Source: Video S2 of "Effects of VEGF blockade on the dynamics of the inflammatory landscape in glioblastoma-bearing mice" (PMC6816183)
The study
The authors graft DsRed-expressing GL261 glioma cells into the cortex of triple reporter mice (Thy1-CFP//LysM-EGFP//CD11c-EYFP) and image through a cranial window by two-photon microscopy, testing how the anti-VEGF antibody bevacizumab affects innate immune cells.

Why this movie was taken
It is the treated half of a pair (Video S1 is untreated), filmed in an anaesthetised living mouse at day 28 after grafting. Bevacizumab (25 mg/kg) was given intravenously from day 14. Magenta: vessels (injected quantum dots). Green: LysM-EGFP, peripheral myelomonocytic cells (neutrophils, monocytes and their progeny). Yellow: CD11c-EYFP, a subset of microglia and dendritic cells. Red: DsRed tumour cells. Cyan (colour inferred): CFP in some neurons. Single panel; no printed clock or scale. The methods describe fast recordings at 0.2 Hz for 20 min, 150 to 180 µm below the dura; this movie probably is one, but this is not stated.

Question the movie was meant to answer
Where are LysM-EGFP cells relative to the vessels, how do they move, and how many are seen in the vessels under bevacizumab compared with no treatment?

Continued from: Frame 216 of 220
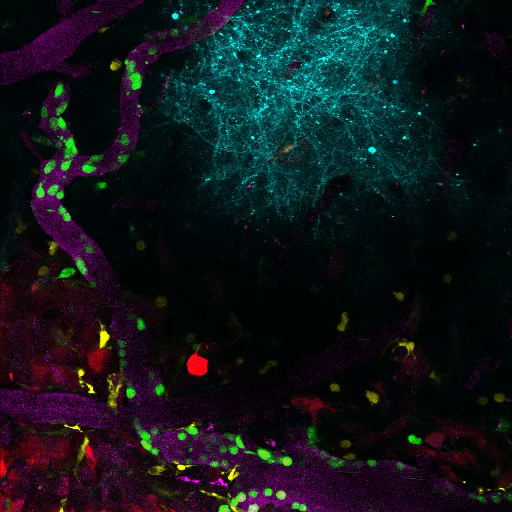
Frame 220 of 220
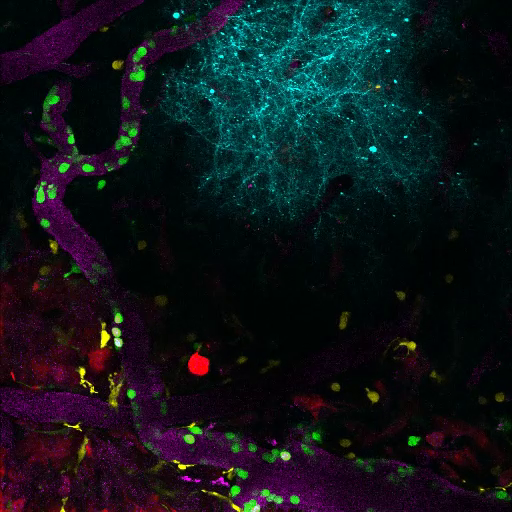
The venule ends as it ran throughout, as a rolling route with a few held LysM-EGFP cells. One pulse spreads down the trunk and then largely clears, and three bright multichannel cells appear together on its tumour-facing wall within one frame step, fitting fast rolling or recapture. A site lower on that wall stays occupied, as does a pale cell's site on the large vessel, so adhesion there is probably firmer. On the bend's outer wall, the held cell keeps its place as the pulse passes, its tail pointing upstream, which suggests bonds strained by shear. One apparent pause is a repeated image.

Outside, the former tumour-edge cell extends thin processes and flattens against the venule; less of its body is visible, but entry is not shown. A slender cell appears briefly in the neuronal arbor, again fitting capillary transit. The CD11c-EYFP arch remains partly open around its core, so lasting engulfment is unsupported.

Overall, most LysM-EGFP cells stay intravascular, with no captured wall crossing or clear leakage. Whether bevacizumab causes this requires the untreated movie.

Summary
Bevacizumab-treated cortex beside a glioma keeps a quantum-dot-filled, venule-like network that most visible LysM-EGFP cells use as a rolling route. Frames have no clock and every fifth image is repeated, so about 176 are distinct; at 0.2 Hz they would span about 15 minutes. The winding venule holds about 11 cells at first, about two dozen from frames 60 to 96, about nine in the lull near 120, and about 30 near the end. Two branches deliver pulses that crowd at their merge and then clear, as in selectin-type rolling. A minority holds or creeps from early on, while others overtake it, which fits integrin-dependent arrest or crawling: at the bend at 13–41, 58–76, 88–111, 113–140, 128–157 and 208–220, in the stubby branch at 183–192, and a bright cell at 197–213. Each creeps or holds for a time, and most are eventually lost or leave. A few cells outside move amoeboidly; one reaches the venule's outer wall near 132, leaves by 157 and is back at 216. No wall crossing or clear leakage is seen: the tissue background beside the bend does not rise. Molecular bonds are inferred from motion.

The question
The movie answers this partly. Position is clear: most LysM-EGFP cells lie inside vessels, often along the walls, and only a few lie in tissue. Motion is fairly clear: most roll in pulses, a minority crawl or hold at any one time, and tissue cells creep and change shape. Numbers fluctuate two- to fourfold within the movie, so one snapshot would mislead. In the untreated Video S1, the large vessel in the tumour shows short streaks in most frames looked at and no compact cells lining its lumen; the EGFP cells that stay lie irregularly beside the wall. This fits its caption, that cells are carried away quickly, and differs from the lining seen here. It is still one movie of each, in different vessels, and the untreated lumen is barely labelled, so counts cannot be compared fairly. In other tumours, bevacizumab treatment goes with raised endothelial ICAM-1 and more leukocytes (PMC10119234), which would suit stronger adhesion here but is not tested.

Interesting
Traffic is pulsed and denser after frame 1, and the same places, the bend's outer wall and the outer side of the merge, hold cells repeatedly. Supply may fluctuate upstream, local flow or endothelium may favour adhesion there, or imaging may activate endothelium. I am confident of the pulses and the repeated sites, unsure of the cause. Flow measurements, varied laser dose and P-selectin or integrin blockade would test this.

Bright, pale multichannel cells occur from early on (12, 16, 68–73, 157) and include the crawler at 197–213. Quantum-dot puncta also brighten beside CD11c-EYFP cells along the large vessel, while lumen signal falls by roughly 40%. Myeloid uptake of quantum dots is possible, but saturation, bleed-through or slow focus drift could contribute. Confidence is low to moderate. Spectral unmixing and flow cytometry of blood, with and without quantum dots, would tell.

One tissue cell contacts the venule's outer wall repeatedly (132–145, 216–220). Another sinks from view beside the bend near 120, and a dim cell emerges at a small capillary loop and crawls back to the venule by 167. It is probably the same cell rather than a new exit from the vessel. This could be perivascular surveillance or chance. Volumetric tracking with basement-membrane labelling and chemokine-receptor blockade would test it.

